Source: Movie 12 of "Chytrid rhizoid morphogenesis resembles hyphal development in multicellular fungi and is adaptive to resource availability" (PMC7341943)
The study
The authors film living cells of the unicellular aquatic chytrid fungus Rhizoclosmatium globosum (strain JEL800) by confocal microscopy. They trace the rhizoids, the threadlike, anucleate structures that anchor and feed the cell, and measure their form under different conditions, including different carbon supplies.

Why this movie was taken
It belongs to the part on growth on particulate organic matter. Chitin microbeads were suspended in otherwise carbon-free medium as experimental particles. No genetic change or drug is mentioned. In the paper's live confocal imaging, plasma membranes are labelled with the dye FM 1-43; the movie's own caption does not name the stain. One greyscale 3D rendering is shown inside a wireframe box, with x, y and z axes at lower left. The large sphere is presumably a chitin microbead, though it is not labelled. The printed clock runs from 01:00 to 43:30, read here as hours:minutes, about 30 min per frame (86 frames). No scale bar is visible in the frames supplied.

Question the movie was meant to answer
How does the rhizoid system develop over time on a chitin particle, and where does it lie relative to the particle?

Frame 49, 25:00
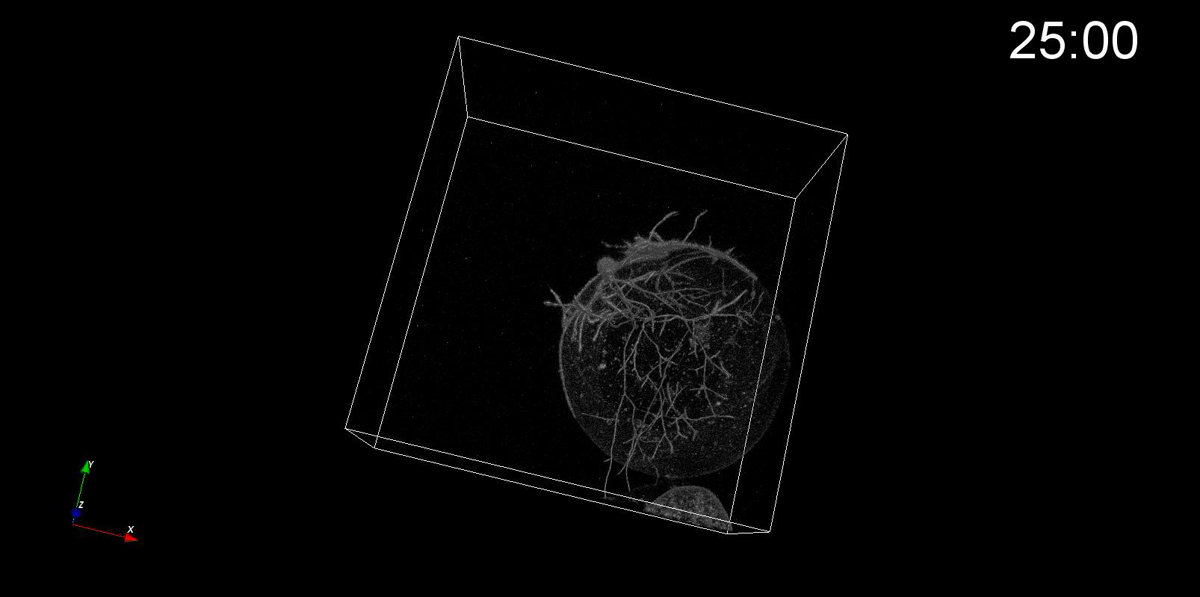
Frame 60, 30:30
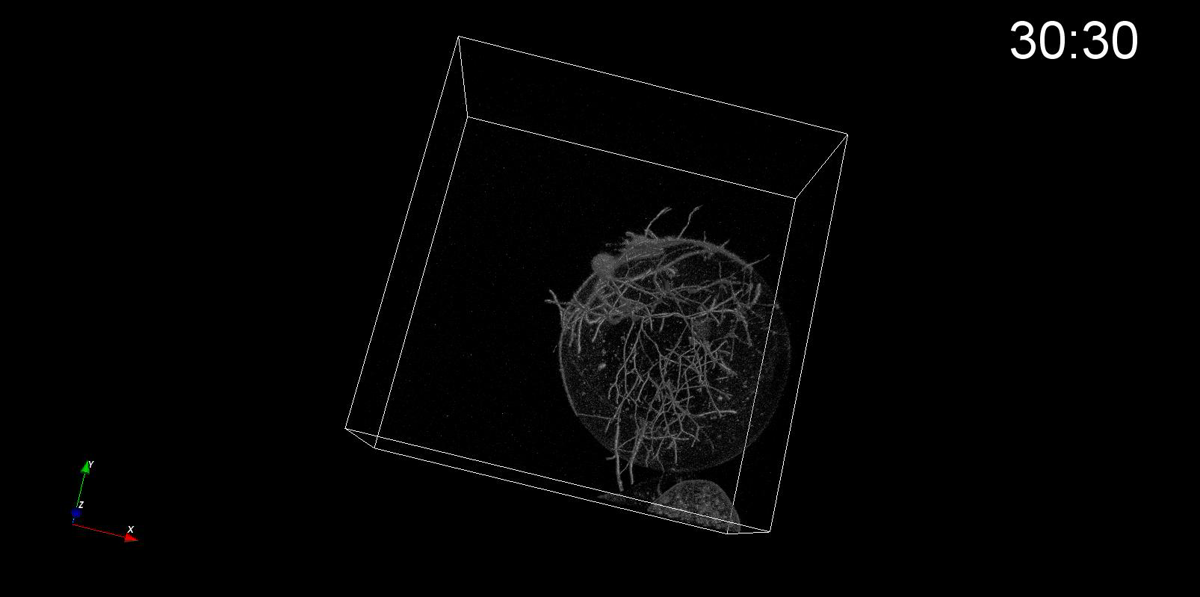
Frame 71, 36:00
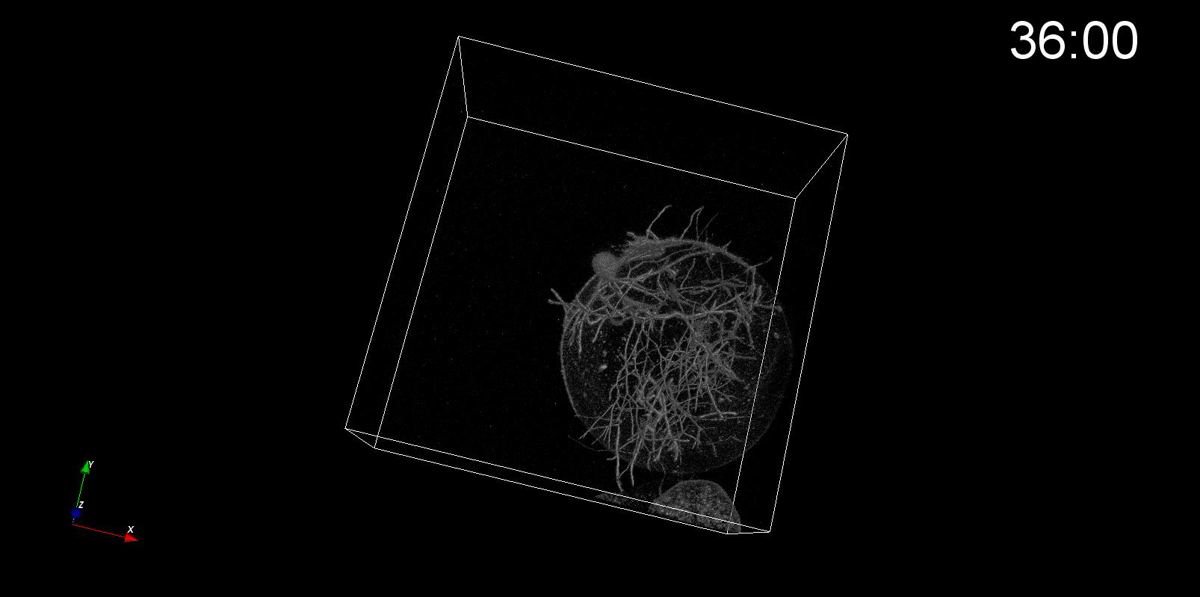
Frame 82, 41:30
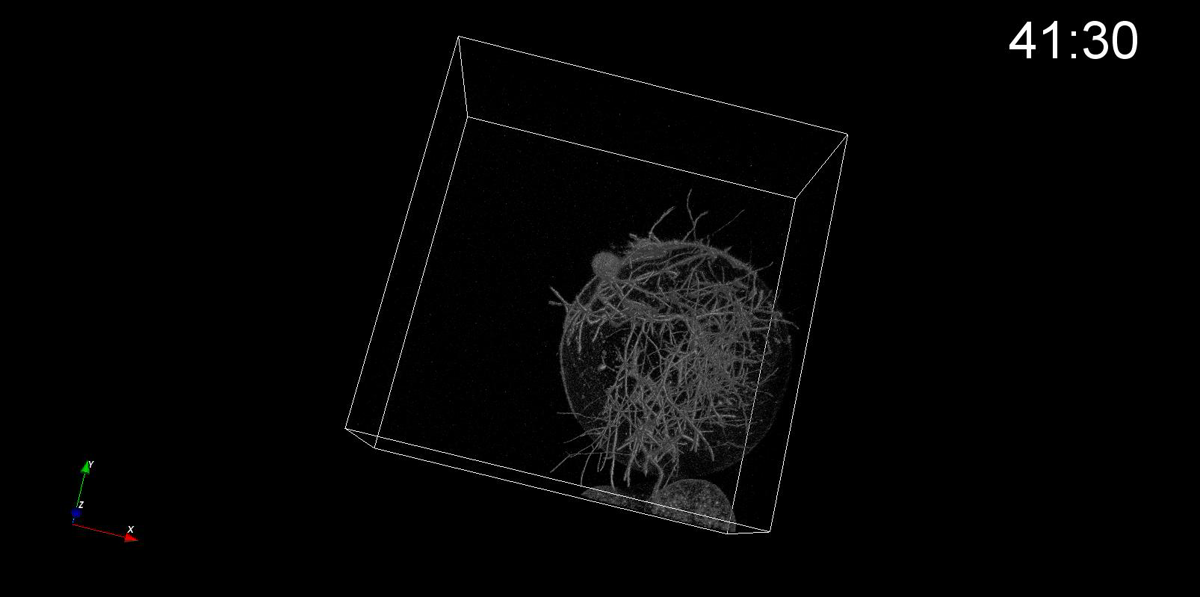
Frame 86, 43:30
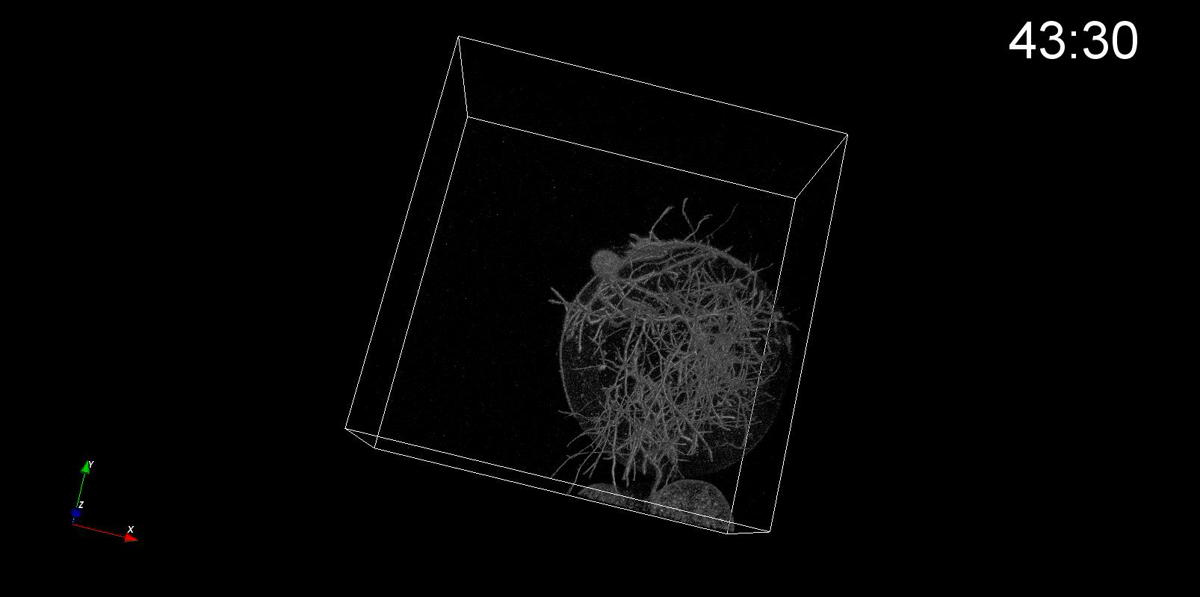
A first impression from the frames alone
Rhizoid tips beside an empty stretch of chitin stay arrested for about 20 hours. Seen: short, nearly parallel finger-like rhizoids near the cell point into the sparse flank by about 19:30-22:30 and keep nearly the same lengths to 43:30, while tips farther from the cell fork repeatedly. The rim line that appears when the free rhizoid vanishes borders the same flank, yet no obvious branches enter from it. A long cross-thread from the far trunk also stays almost unbranched on this side for many hours, while its other side becomes bushy. Inference: uncolonised chitin near the cell is not enough to trigger branching. Local tip dormancy, poor or modified chitin, or allocation to dominant trunks could explain it. This also weakens the idea that adhesion to chitin turns a searching rhizoid into a feeding one. The fingers might instead leave the rendered depth.

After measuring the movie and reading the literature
Early chytrid feeding threads stop while others spread
On one chitin bead, three short threads of a chytrid fungus keep their tips in place for many hours (one of them for about 32) while the cell fills the rest of the bead from other branches, but tips in open water and one thread in a rich uniform medium stop too, so the halt cannot be put down to the chitin beside them.

First, what could not be tested. There is one bead time-lapse and it is a rendered projection. No stack, tip marker or trunk ablation is available, so depth and cause remain open.

Beside the cell, short rhizoids point into a sparse flank of the bead. Their tips do stop. All three that I followed (3 of 3) stay within about 2 px of their place relative to a bead-fixed speck from frame 53 to 86, and two of them were already fixed at frame 44. The same scene shows real growth: distal coverage rises from 9.9% to 73.1%, and a branch entering the flank advances 24 px in 2 h.

The history alters the reading. The longest finger appears to be a rhizoid that first waved in the water, then came to lie on the bead at about 10:30-11:30. Its tip has the same offset at 11:30 as at 27:00, so its arrest lasts about 32 h; during the bead's turn I rely on the eye. Another finger stops only at about 17:30. The rhizoid is not inert: two branches leave its base side into the water just after landing. The flank is not always empty: from about 40:30 branches enter from the interior side.

Nor is arrest tied to an empty patch of chitin. Three of four tips in water stay within 4.5 px in frames 53-86; the fourth shifts 12 px. In Movie 8, in uniform carbon-rich medium, the first rhizoid keeps its end for about 18 h while its siblings spread. That is one rhizoid in one cell, and I claim no more than these two cells.

Truncation by the stack is the main rival. One finger ends at the edge of a dark disc that looks like a cut face; the other two end well outside it. Unusable chitin is weakened by the late branches, unless they lie at another depth.

The best account is that early tips are left behind as other branches, chiefly inside the bead, take over. The pattern is seen; the allocation is inferred. The paper already says that interior branching comes from pioneer rhizoids, and Figure 4c draws the surface rhizoids unchanged. It times no tips. Selective investment is known in wood-decay mycelia.

What is left is small: tip positions and times in one cell, and one landed rhizoid whose tip did not turn bushy on contact.

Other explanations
(1) Fingers leave the imaged depth (about 15%). For: a dark disc in the bead looks like a cut face of the stack, and Movie 11 shows flat cut beads; B ends at the disc edge. Against: A and C end about 20 px outside it over imaged bead shell, and A keeps its tip while the bead turns. No full stack, so untested. (2) Poor or modified chitin (about 5%): weakened by late branches entering the flank, though they may be at another depth; does not explain Movie 8. (3) Local depletion or self-avoidance (about 8%): untested; Movie 8's first rhizoid stops when few neighbours exist. (4) Dead or sealed tips, for example light damage (about 7%): untested; other parts of the same cell grow under the same light. Whole-bead drift and repeated frames are excluded for A-C because new branches appear around them while the spot is still.

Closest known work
PMC7341943 (source; opened): nearest. Same: this movie, interior branching from pioneer rhizoids, surface rhizoids drawn unchanged in Figure 4c. Differs: no individual tip timed. PMC6976561 (opened, passages): in wood-decay cords, connecting cords thicken and non-connected mycelium regresses when a large new resource is found; same idea of selective investment, but multicellular and regression rather than arrest. PMC12115818 and PMC8887899 (opened, passages): R. globosum chitin use and life-cycle atlas; passages found do not describe tip arrest. PMC5519613 (not opened; abstract opening only): A. niger hyphae continuing or not after dissection of a compartment. Left as new: only the timing and tip positions in one bead cell.

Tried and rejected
Phase correlation locked on to the static wireframe. Threshold tip finder failed for B, the spike and the far thread. Half-maximum fits were unreliable for A and C, giving spurious slopes of 0.23 and 0.675 px/h because of a bright speck beyond A and weak contrast at C. Updating template slid along the filament. Trunk control crossed the wireframe. Ridge coverage fell as the network became dense. First Movie 8 hook readout jittered, 639-652 px, and was contaminated late by the enlarging cell; replaced in a check. Free-rhizoid length (55-61 px, frames 10-17) includes bead-edge pixels and is not used, so when it stopped before landing is not known. My first report said that A neither lengthens nor branches: the close look in a check contradicts 'nor branches', and I withdraw it.

